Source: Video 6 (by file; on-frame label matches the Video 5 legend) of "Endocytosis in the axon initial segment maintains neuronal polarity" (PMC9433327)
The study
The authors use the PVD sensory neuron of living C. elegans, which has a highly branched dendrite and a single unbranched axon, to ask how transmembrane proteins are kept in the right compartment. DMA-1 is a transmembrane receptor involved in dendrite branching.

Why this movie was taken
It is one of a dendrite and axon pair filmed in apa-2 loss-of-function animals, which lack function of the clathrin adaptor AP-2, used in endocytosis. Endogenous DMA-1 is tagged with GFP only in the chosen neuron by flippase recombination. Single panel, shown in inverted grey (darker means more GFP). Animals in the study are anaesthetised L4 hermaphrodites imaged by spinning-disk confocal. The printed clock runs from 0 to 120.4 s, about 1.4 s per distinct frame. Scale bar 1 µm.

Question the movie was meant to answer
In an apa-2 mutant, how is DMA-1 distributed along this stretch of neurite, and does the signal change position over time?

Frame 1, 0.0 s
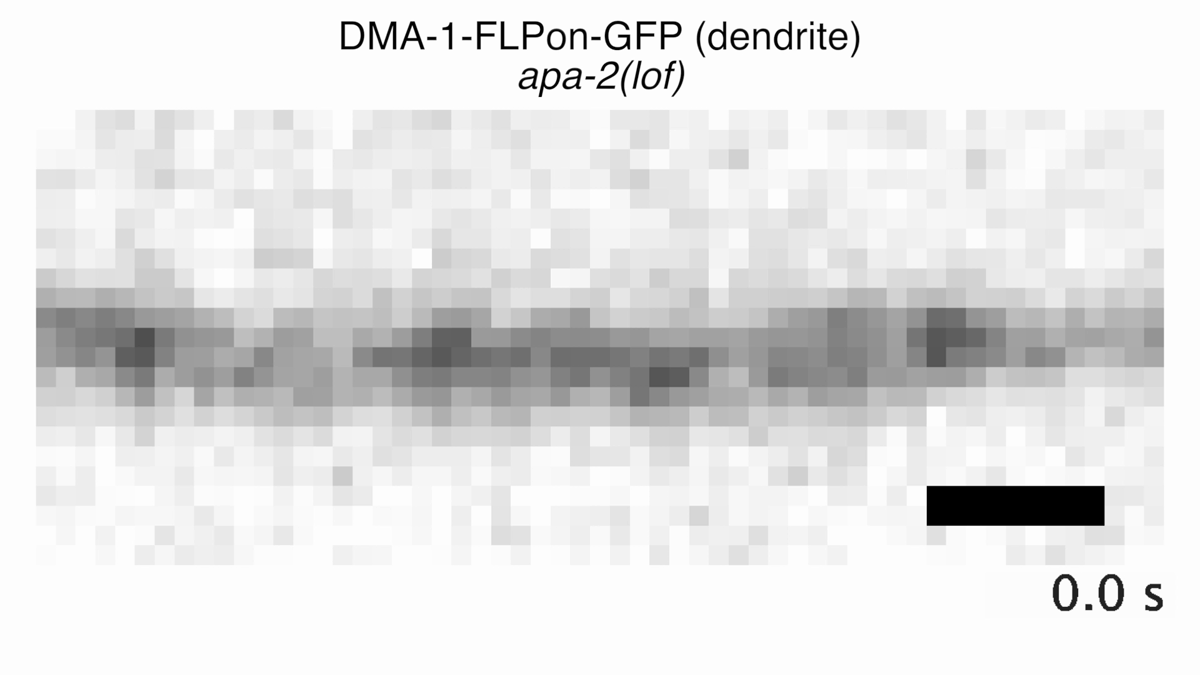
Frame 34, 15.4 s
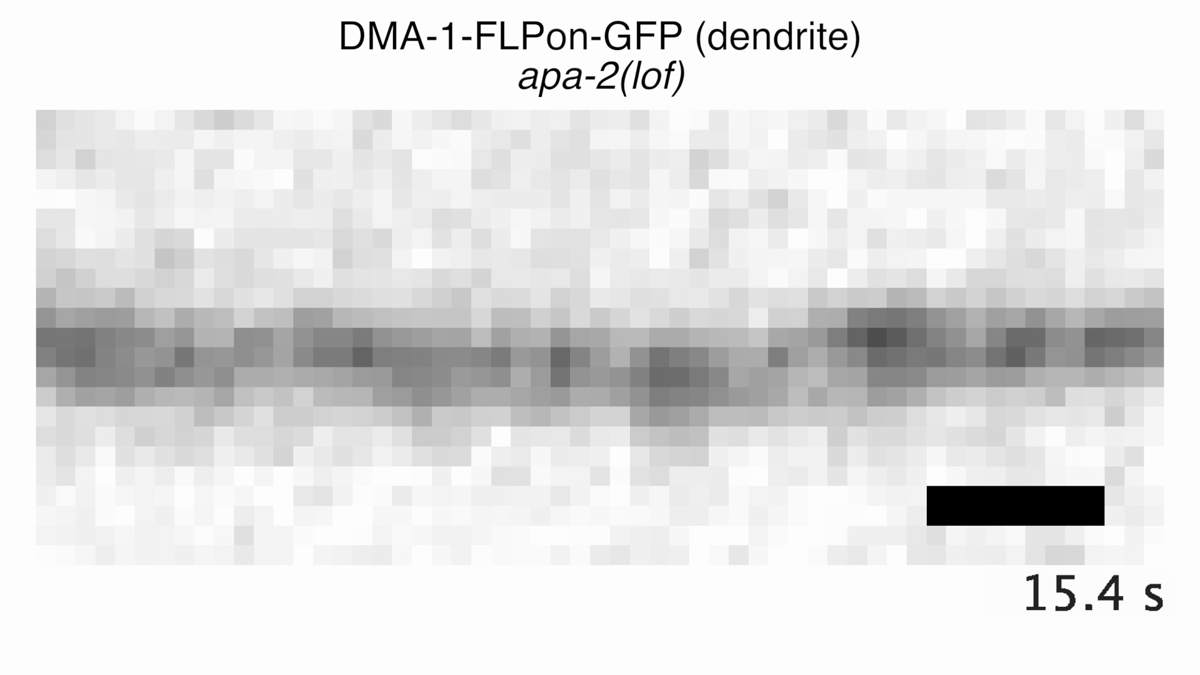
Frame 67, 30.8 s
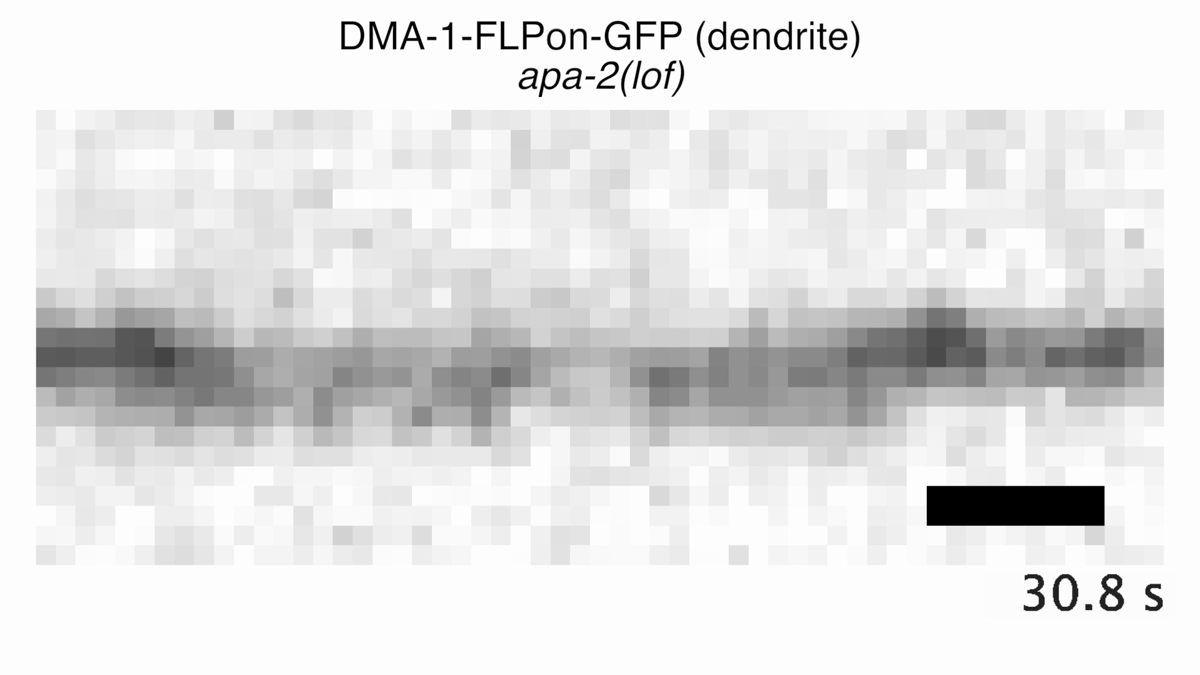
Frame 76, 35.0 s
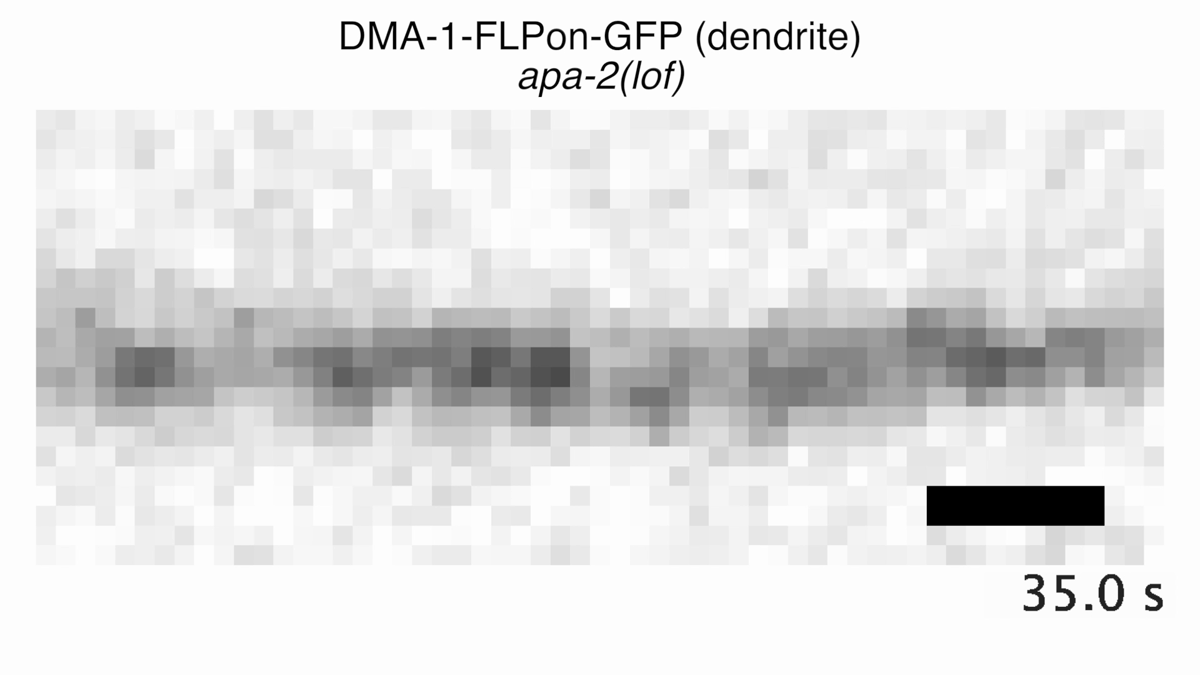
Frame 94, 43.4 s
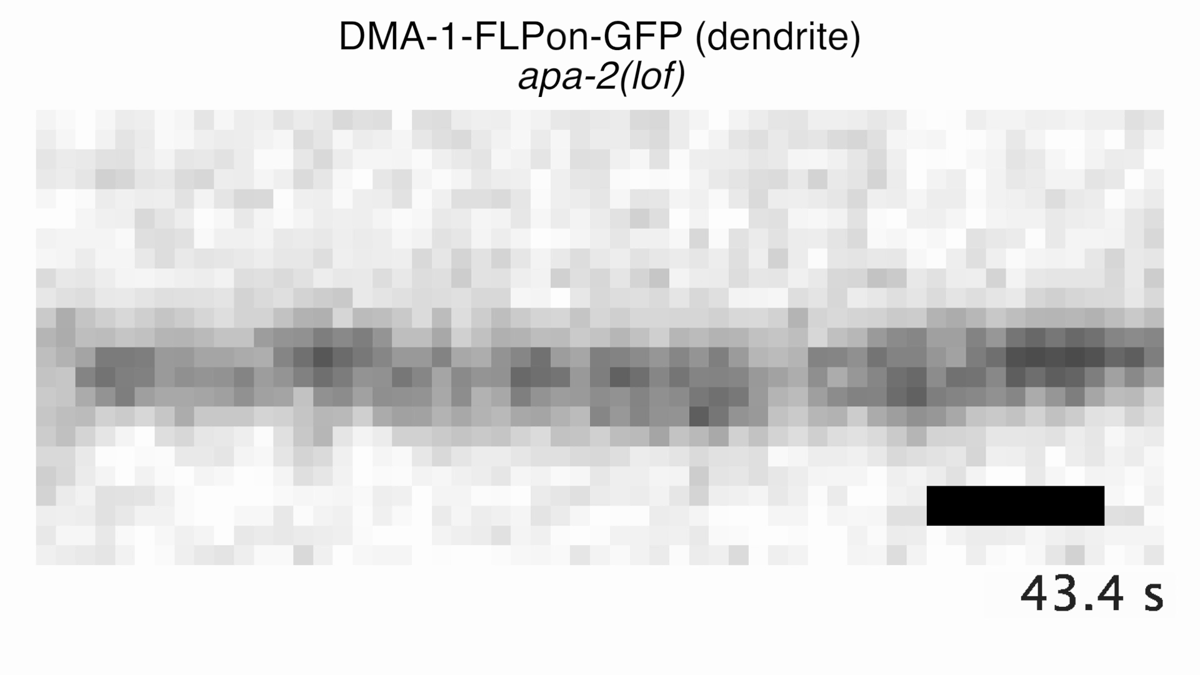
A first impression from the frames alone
DMA-1 forms a continuous, rapidly reshuffling pool without net transport instead of discrete puncta. Seen: the receptor fills the neurite as one uneven band from 0 to 120 s. Its patches change within one 1.4 s step, and none makes a sustained run. According to the notes, the companion apa-2 recording shows separate travelling puncta and the wild-type axon initial segment shows mostly stationary puncta. Inference: without AP-2, receptor that would be gathered into endocytic structures stays in the plasma membrane and diffuses. If this is axon, endocytosis would normally remove dendritic receptor that strays there, and a fixed barrier alone would not be enough. The printed and legend labels conflict, so the compartment must be confirmed first.

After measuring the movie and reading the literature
Stray dendrite receptor spreads diffusely in mutant axon
In the one available movie of a worm axon lacking an endocytosis adaptor, a dendrite receptor forms a continuous, quickly changing haze instead of dots, which the source paper itself reports; the labels printed in two companion movies appear to be swapped.

What the movie cannot test comes first. It has no surface label, no bleaching experiment and no wild-type axon partner, and it is 1 neurite in 1 movie. Membrane residence, diffusion and dependence on AP-2 are therefore not shown by it. A search for faint travelling spots proved insensitive, and the patches do not relax as simple diffusion predicts.

What is seen: DMA-1, a receptor that belongs in the PVD dendrite, fills this stretch as one uneven band. Signal varies 28% along the neurite, against 69% in the punctate apa-2 companion and 56% in the wild-type AIS. Profiles 1.4 s apart correlate at 0.42, against 0.87 in the companion. Two controls make this meaningful. Adding this movie's noise to the companion, at nearly equal brightness, leaves its correlation at 0.76-0.79, so puncta as bright as the companion's would have been noticed. A simulated static band with the same noise has no memory between frames (-0.01), whereas the real band has some (0.36), so the reshuffling is partly real. Upper and lower rows also fluctuate together (r = 0.27, chance ±0.05), and there is no bulk drift over the first three steps. A weak leftward lean at lag 5 and faint streaks leave room for occasional dim movers.

Which compartment? Mirrored, this file's kymograph resembles the panel labelled axon in Extended Data Fig. 7a; the file printed 'axon' resembles the panel labelled dendrite, about 22 time points later. Matched by eye, this indicates that the legends are right and the printed labels swapped.

The explanation offered by the first reader is the authors' own. They describe DMA-1 as diffuse and not punctate in the apa-2 axon, count almost no mobile vesicles in 10 animals, find stable AIS vesicles falling from about 2.4 to 0.35 per animal in 16, find the diffusion barrier unchanged, and conclude that entry is by lateral diffusion, with endocytic clearance adding to the barrier. The AP-2 motif deletion proposed as a test is also there. Two points limit the reading. Wild-type axon stills are nearly empty, so conversion from puncta to haze is documented for the AIS rather than the distal axon. And the surface reporter falls in apa-2, which the authors read as less internalised receptor rather than a direct measure of surface receptor.

The nearest other paper opened, PMC4669152, already read diffuse DMA-1 in the dendrite as membrane and puncta as vesicles. What remains new is a rate of reshuffling in one movie and a probable labelling error. Low interest.

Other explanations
1. Dim, fast or crowded unresolved vesicles: about 12%. For: patches span several pixels, faint oblique streaks, non-diffusive mode decay, and an insensitive run test. Against: no coherent displacement at lags 1-3; puncta as bright as the companion's would survive this noise; near-zero mobile vesicles in 10 animals (ED Fig. 7c).
2. Noise on a static band: 3%. For: CV of a simulated static band equals the observed one. Against: it gives lag-1 autocorrelation -0.01 against 0.36, and split-half r = 0.27.
3. Focus or movement: 3%. For: signal falls over time. Against: neurite stays in place and patches change independently along it.
4. Printed label right (true dendrite): 2%. Against: the visual match of both kymographs to ED Fig. 7a and the Video 5 and 6 legends.

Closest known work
PMC9433327 (source, passages and figures opened): same observation, same interpretation, apparently the same recording. Left as new: only a rate for the reshuffling and the apparent label swap. PMC11964910 (opened): its correction; does not mention the swap. PMC4669152 (passages opened): overexpressed DMA-1::GFP in wild-type PVD dendrite is mostly diffuse, read as plasma membrane, with puncta read as vesicles, plus FRAP; same two pools, but dendrite, and rab-10/exocyst mutants. PMC3576620 (abstract opening in search only, not opened): AP-2-dependent endocytosis keeps NCKX2 low on the somatodendritic surface; other protein and compartment.

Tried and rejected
Oblique-line search: insensitive, not used as evidence of absence (25). Mode decay as a measure of diffusion: not proportional to squared wave number, no coefficient claimed (24). Static share: does not separate diffuse from mobile puncta (22, 37). First tracing followed the scale bar (21) and was redone (22); first wild-type AIS tracing was poor (CV 0.95) and was replaced by a ridge trace (CV 0.56). A check returned nothing and was rerun as 37.

